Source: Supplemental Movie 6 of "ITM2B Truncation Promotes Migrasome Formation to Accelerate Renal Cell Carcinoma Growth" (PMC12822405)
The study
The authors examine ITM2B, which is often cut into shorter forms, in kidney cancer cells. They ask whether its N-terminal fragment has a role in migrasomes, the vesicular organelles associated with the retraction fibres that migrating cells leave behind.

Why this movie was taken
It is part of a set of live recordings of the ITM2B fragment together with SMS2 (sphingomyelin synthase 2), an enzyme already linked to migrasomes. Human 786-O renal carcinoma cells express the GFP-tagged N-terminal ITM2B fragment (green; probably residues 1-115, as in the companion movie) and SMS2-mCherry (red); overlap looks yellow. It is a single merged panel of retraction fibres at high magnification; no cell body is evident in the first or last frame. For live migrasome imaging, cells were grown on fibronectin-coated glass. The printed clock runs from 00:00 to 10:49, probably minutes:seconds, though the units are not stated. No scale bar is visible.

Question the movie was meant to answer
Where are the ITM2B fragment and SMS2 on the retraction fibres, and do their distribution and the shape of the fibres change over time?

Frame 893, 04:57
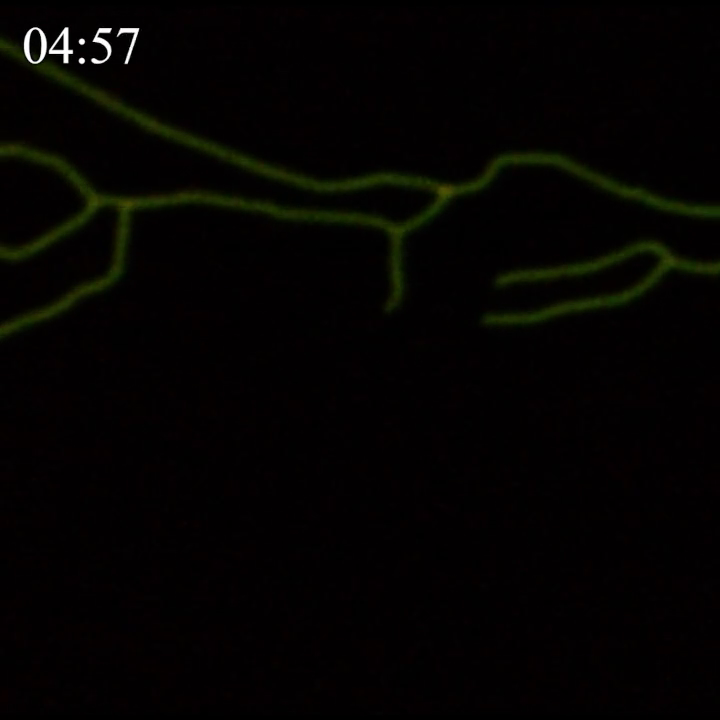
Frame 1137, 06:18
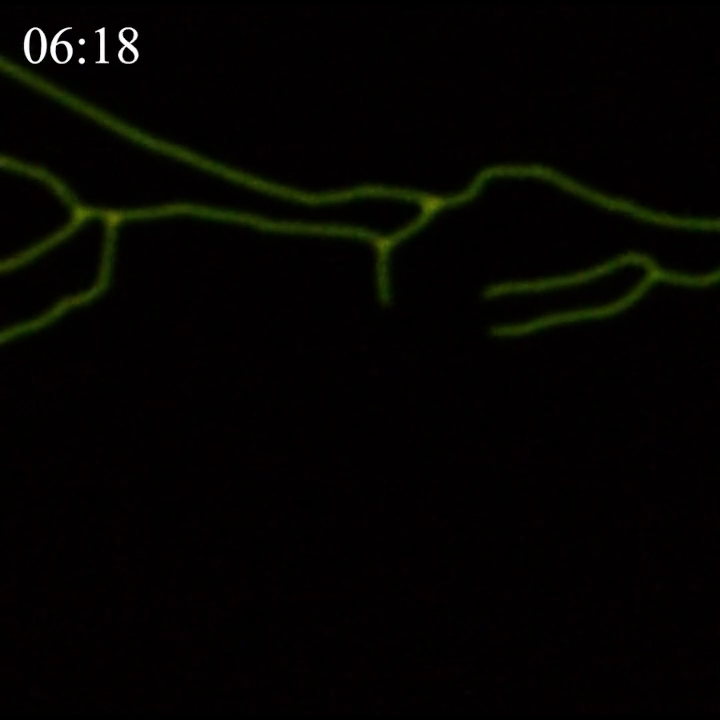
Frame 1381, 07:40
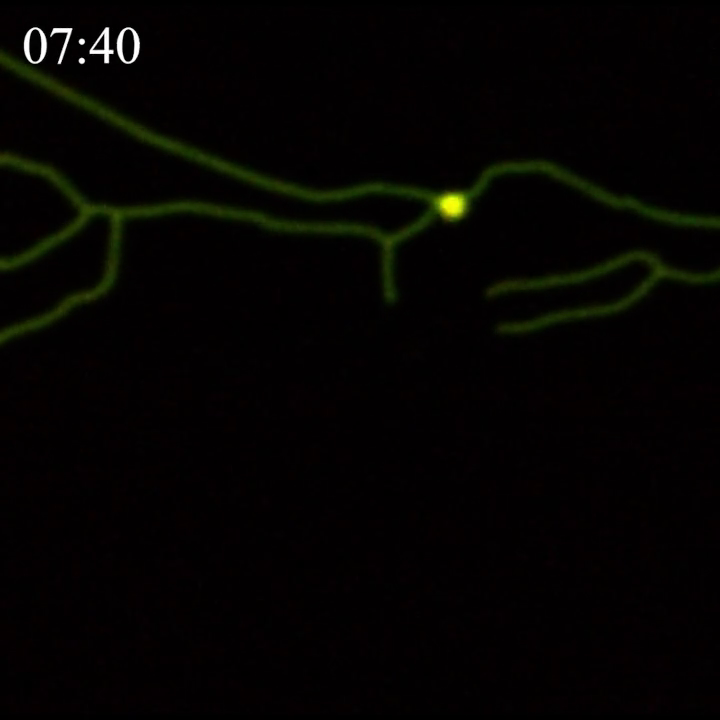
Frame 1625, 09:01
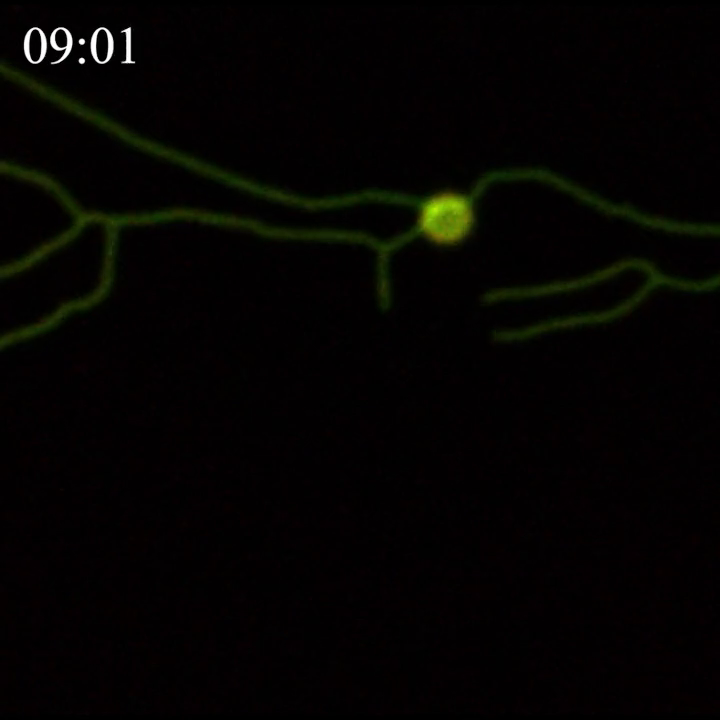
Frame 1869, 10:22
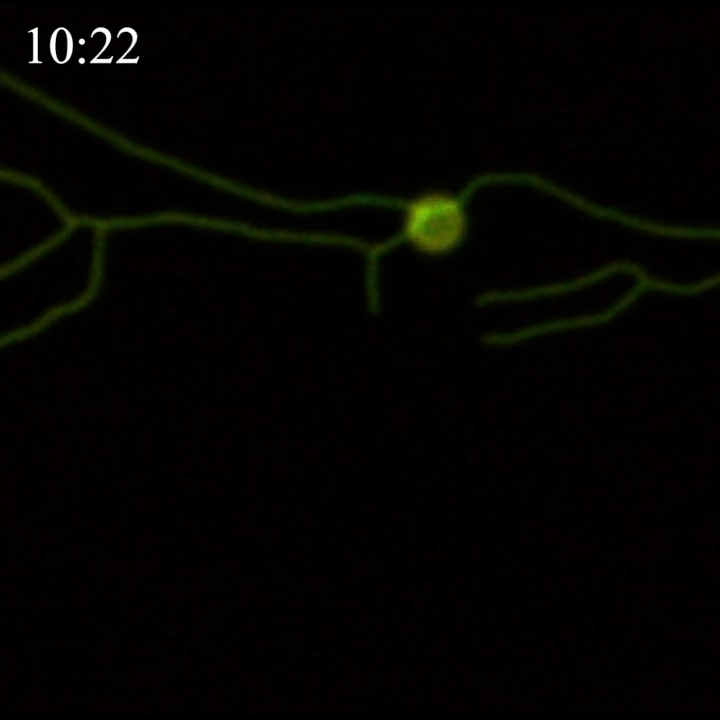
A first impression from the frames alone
Junction pools empty, the tubes buckle, then one junction erupts: a possible handover of the same membrane. Seen: three broad membrane pools empty within about a second (06:57-06:58). The descending branch and other connected fibres then buckle sideways, the upper junction erupts into a broad swelling (07:17-07:20), and the branch is back on its old straight path by 07:23-07:25. The separate fork stays still. Inference: membrane released from the pools may lengthen the tubes, making them slack, and that slack may then be taken up by the single swelling. A fall and return of tension could trigger the swelling. Known: fast tension changes can produce swellings on artificial membrane tubes. Earlier pool collapses caused no such buckling, so this collapse was either larger or coincided with an outside release, such as a fibre end letting go beyond the field.

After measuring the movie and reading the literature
Slack fibres precede one lasting membrane swelling
Once, in a single web of membrane threads left behind by a cancer cell, small junction pools of membrane emptied, some connected threads went slack for about 20 minutes, and one junction swelled into a lasting vesicle as the threads tightened, but the same thread later went slack without any such sequel, so no cause is shown.

No test of cause could be run, and two counts go against a causal chain: of two buckling episodes in this movie one came with a new swelling, and of three pool emptyings examined one was followed by buckling. What follows is one event in one field.

Retraction fibres are thin membrane tubes left behind by a moving cell, pinned to the glass at points; migrasomes grow on them, often at junctions. Here several junctions hold small fluctuating pools of labelled membrane for hours, and one finally becomes a large vesicle.

The clock needs correcting. The paper prints this field at 0, 395, 458 and 564 min, so it reads hours:minutes and samples are about 1.3 min apart. The 'eruption' takes about five minutes, the buckling about twenty. A second-scale tension jump cannot be tested.

The observation then holds. At 06:57-06:58 the upper and left pools drop together and do not refill. One sample later the left descending branch, 166 px with an sd of 1.3, begins to bow; it reaches 196 px, nearly straightens by 07:16, bows again and is straight by 07:22. The far upper fibre bows in the same two pulses. The separate fork keeps its shape within 3 px and registration agrees across the field. The upper junction begins to swell in the second pulse and gains signal as the branch shortens.

The interpretation holds only in part. Pool loss and first swelling gain are of similar size, 27-51 against 64-69 units by normalisation, so a handover is possible. But visible branch slack is worth only about 20 units, two slack pulses follow one emptying, and the vesicle later far exceeds the pools. The same branch bows again at 10:00-10:02, with nothing emptying and no new swelling. The 01:28-01:34 collapse gave no buckling. In Movie S7 a lasting swelling forms without measured slack on the traced fibre, and brief kinks occur there with no swelling. The fork dims too, so it is not a full control.

I favour an unseen release of tension acting on loosely pinned segments, at under even odds; coincidence is a serious rival.

The paper's figure skips these minutes and the passages searched do not mention slack. Junction-biased, reversible, tension-driven bulging is known. What I did not find in four searches is fibres going slack before a lasting migrasome. It merits a wider, faster recording; it is not a mechanism.

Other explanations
1. Buckling and swelling are coincident or only share an unseen cause, about 25%. FOR: 1 event; 1 of 2 slack episodes and 1 of 2 traced swellings are discordant. AGAINST: the second slack pulse, start of swelling and straightening overlap at frames 1313-1329.

2. Handover of the same membrane from pools to slack to swelling (first reader), about 18%. FOR: order; pool loss 51 raw, 39 upper-fibre-normalised, 27 fork-normalised, against a first swelling gain of 64-69 (ratio 1.3-2.4), so not several-fold out. AGAINST: peak visible slack in the branch is worth only ~20 of those units; fluorescence is not membrane area; the vesicle later reaches ~239 above baseline; network and fork dim; 2 of 3 examined emptyings gave no buckling.

3. Medium flow, osmotic or other global disturbance, about 10%. FOR: the fork signal drops at the same time and the field jitters throughout. AGAINST: fork shape and widths steady; slack is local and lasts ~20 min. A disturbance acting only on weakly pinned segments is not excluded.

4. Stage jump, splice or imaging artefact, about 2%: fork and network register together while only some segments bend.

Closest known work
Nearest: PMC11900186 (opened, passages). Raised tension makes bulges on retraction fibres, over 80% at three-way junctions, developing in tens of seconds and vanishing in 3-5 min without tetraspanin; fibres are anchored at tips and discrete points. Same: junction preference, reversible bulges, mechanical cause. Differs: tension imposed by hypotonic medium or aspiration; no slack-then-straightening sequence in the passages read.

PMC9950420 (opened, passages): swellings form and shrink back unless TSPAN4 stabilises them; rapid tension gives swellings on artificial tubes. Same: transient, then lasting swelling. Differs: fast step, no fibre slack in passages read.

PMC12822405 (source, opened in passages): explains swelling by vesicle supply and TSPAN4 recruitment.

PMC7617726 (review, search result only, not opened).

What is left as new: one description of fibres going slack for ~20 min and straightening as a lasting swelling formed. Reversible pools and junction swelling are already known.

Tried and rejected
Stage jump or splice: rejected by registration. Defocus: widths unchanged, though a small axial shift is not excluded. Fork as intensity control: rejected, it dims too. Membrane conservation: came out undecided, ratio 1.3-2.4 by normalisation, much of the upper-fibre slack at or beyond the field edge. Second-scale tension trigger: untestable at 1.3 min sampling. Tests of tension, detachment outside the field and provoked slack: cannot be run on these files. Branch length +6 to +8 px at ~02:00 coincides with small changes in other segments, so not counted as buckling, but it is above the later noise. First profile script failed and was rewritten.

